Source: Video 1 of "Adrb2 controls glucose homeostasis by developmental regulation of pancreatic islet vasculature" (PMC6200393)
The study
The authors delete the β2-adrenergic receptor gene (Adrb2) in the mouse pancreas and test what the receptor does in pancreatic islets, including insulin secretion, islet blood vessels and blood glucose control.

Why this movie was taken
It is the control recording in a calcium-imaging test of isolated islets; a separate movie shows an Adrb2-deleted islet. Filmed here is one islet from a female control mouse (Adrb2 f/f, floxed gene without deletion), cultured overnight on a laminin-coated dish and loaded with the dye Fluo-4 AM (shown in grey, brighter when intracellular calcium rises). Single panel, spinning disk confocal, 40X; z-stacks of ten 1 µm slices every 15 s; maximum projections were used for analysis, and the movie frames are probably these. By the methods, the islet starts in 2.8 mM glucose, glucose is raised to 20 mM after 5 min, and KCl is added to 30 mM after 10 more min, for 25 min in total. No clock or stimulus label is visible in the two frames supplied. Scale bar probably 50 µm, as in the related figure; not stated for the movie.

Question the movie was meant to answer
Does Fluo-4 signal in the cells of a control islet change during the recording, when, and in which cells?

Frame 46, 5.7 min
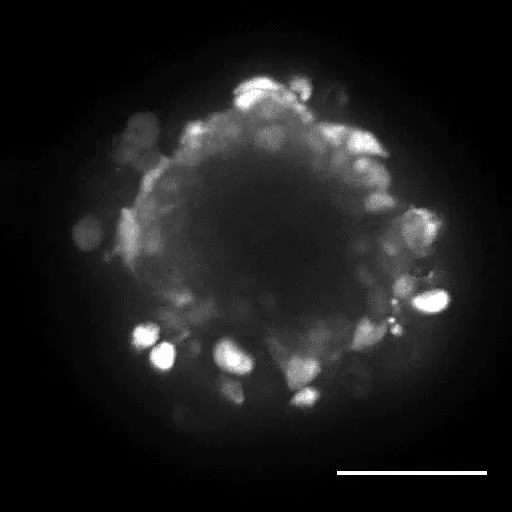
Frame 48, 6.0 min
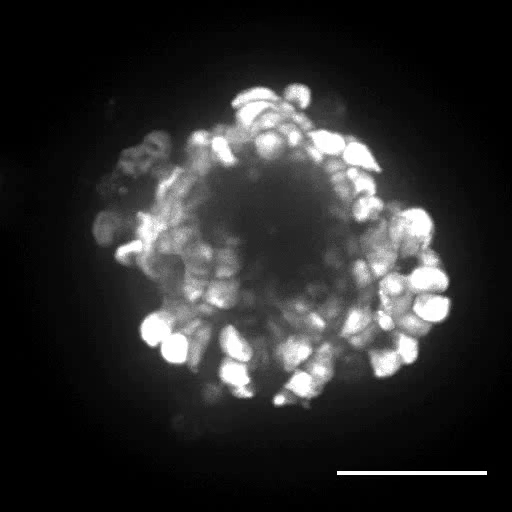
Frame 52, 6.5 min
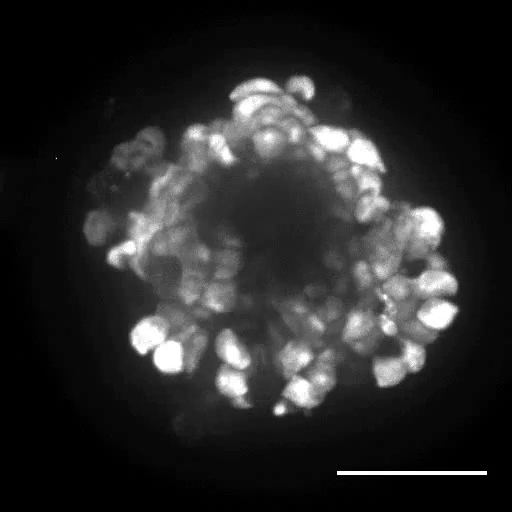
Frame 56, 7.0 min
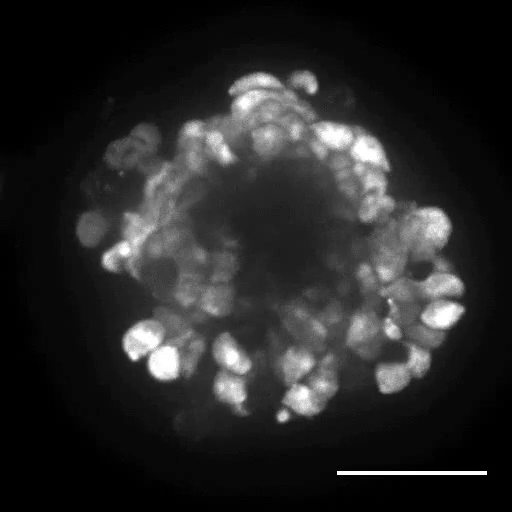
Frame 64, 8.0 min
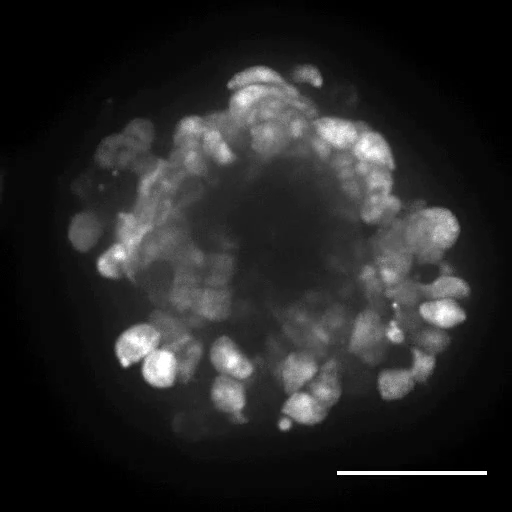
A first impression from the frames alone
Brightness follows islet volume in both episodes, so the apparent stimulus responses may be largely osmotic. Seen: the rim shrinks by about 17% (6.0 min) and 18-20% (15.6 min) in width as it brightens, then dims while swelling over minutes. Unsaturated packed cells brighten about 1.8- and 1.6-fold, against roughly 1.7- and 1.8-fold expected from shrinkage alone. Known: Fluo-4 is a single-wavelength dye, so its signal depends on dye concentration as well as calcium. Inference: raw brightness traces could pass for glucose and KCl calcium responses in a control islet. A brightness-against-volume plot would separate the two, because calcium should appear as a loop or an offset from the dilution line.

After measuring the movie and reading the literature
Islet brightening tracks shrinkage in a calcium recording
In this one control recording a pancreatic islet suddenly shrinks when glucose and then KCl are added, and its brightening, reported as a calcium rise, is close to the amount expected if the same dye were simply squeezed into a smaller volume, although the movie cannot prove that cause.

The deciding tests, a calcium-insensitive dye or an osmotically matched control, do not exist in these data. What follows is a strong coincidence of size and brightness in one islet, with cause inferred.

This control movie shows a mouse islet loaded with Fluo-4 receiving high glucose and then KCl; brightening is read as calcium entry. At both additions, 2 of 2, the islet also shrinks abruptly. Registered to itself, its linear size is constant for five minutes, then 15% smaller at frame 48 and 17-18% smaller at frames 124-126, with slow recovery. The method recovers synthetic shrinkage correctly. Cell spacing contracts and edge cells crumple.

A fixed amount of dye in a smaller volume should brighten as the inverse cube of size. Of 59 bright regions, 21 were unsaturated enough to test. In 16 of 21, brightness times size cubed stayed within 20% of its pre-addition value at both peaks; the medians were 1.02 and 0.98. Whole-rim recovery slopes were -3.18 and -3.11. After size returned in 20 mM glucose, brightness was 74.1 against 73.9 before.

Several measurements pull the other way. Only 9 of 21 regions had near-cubic recovery slopes in both episodes. Subtracting a plausible background leaves a 10-17% excess in mid-brightness pixels and more in dim ones. A simple exponential in time describes the KCl recovery equally well. One dim cell brightened less than dilution predicts. The other 38 regions saturate. Calcium may therefore add to the signal.

The Methods say concentrated glucose and KCl were added by hand. Well mixed, they should shrink cells only about 2% and 5-6% (my calculation), so an unmixed bolus is inferred, not seen. The size at the end of KCl fits the mixed value.

Video 2, one Adrb2-deleted islet, shrinks only about 2% per addition. Its brightness jumps uniformly when it moves sideways and drops when it moves back. The two examples may have met different osmotic shocks; I cannot extend this to the averages in Fig 3E.

The nearest paper, PMC11233695, shows with Fura-2 that hypertonicity contributes real calcium signals to the glucose first phase; it does not treat dye concentration.

I put dilution as the main source of these transients at about 70%. The movie does not show that the islet lacked a calcium response, only that brightness alone cannot demonstrate one here.

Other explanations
1. A calcium rise coinciding with shrinkage: about 20% as the main cause; as a minor addition (10-30% in some cells) about even odds. For: both stimuli should open calcium channels; hypertonicity itself raises first-phase calcium in islets at raised glucose, measured with ratiometric Fura-2 (PMC11233695); the background-corrected excess and the exponential fit; cell D product about 1.1-1.2 at glucose. Against: magnitude matches the cube in 16 of 21 regions, no plateau in high glucose, nothing extra for KCl. 
2. Focus or stage shift: about 6% as main cause. For: frame 46 is another plane, new cells appear at frame 48, Video 2 jumps 1.5-fold with a shift. Against: spacing of the same cells shrinks and recovers smoothly. Some contribution is likely. 
3. Active contraction: under 3%; untested. 
4. Gain change or splice: under 2%; recovery is smooth. 
5. Saturation: clips the bright cells, but the 21 unsaturated regions remain.

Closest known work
Nearest opened: PMC11233695. In perifused islets the first-phase calcium response (Fura-2) needs the hypertonicity of a glucose step, and L-glucose reproduces it at raised but not at 3 mM glucose. Same: an osmotic part in a glucose transient. Differs: real ratiometric calcium, small steps, no measured shrinkage or dye concentration. Left as new: a measured brightness-against-size relation in one published islet Fluo-4 recording. Also opened in passages: PMC12220942 (hypertonic perfusate impairs secretion, no dye confound) and PMC10380586 (corneal cells, calcein for volume and fura-2 for calcium, shrinkage at manual pipetting noted; their calcein signal falls, the opposite direction to brightening by concentration). Abstracts only: PMC5958052, PMC5785485, PMC2763293. No paper plotting islet Fluo-4 against islet volume turned up in 8 searches.

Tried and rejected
SIFT/RANSAC landmarks (library absent). First registration stuck at 1.000 from a poor starting simplex; redone and checked with synthetic shrinkage. First brightness mask biased by selecting on maximum; replaced. Half-maximum cell areas rejected for touching cells and saturation. Dim cells as calcium-insensitive controls: inconclusive. Recovery time course as proof: rejected, since an exponential does as well for KCl. Literature searches: checks.

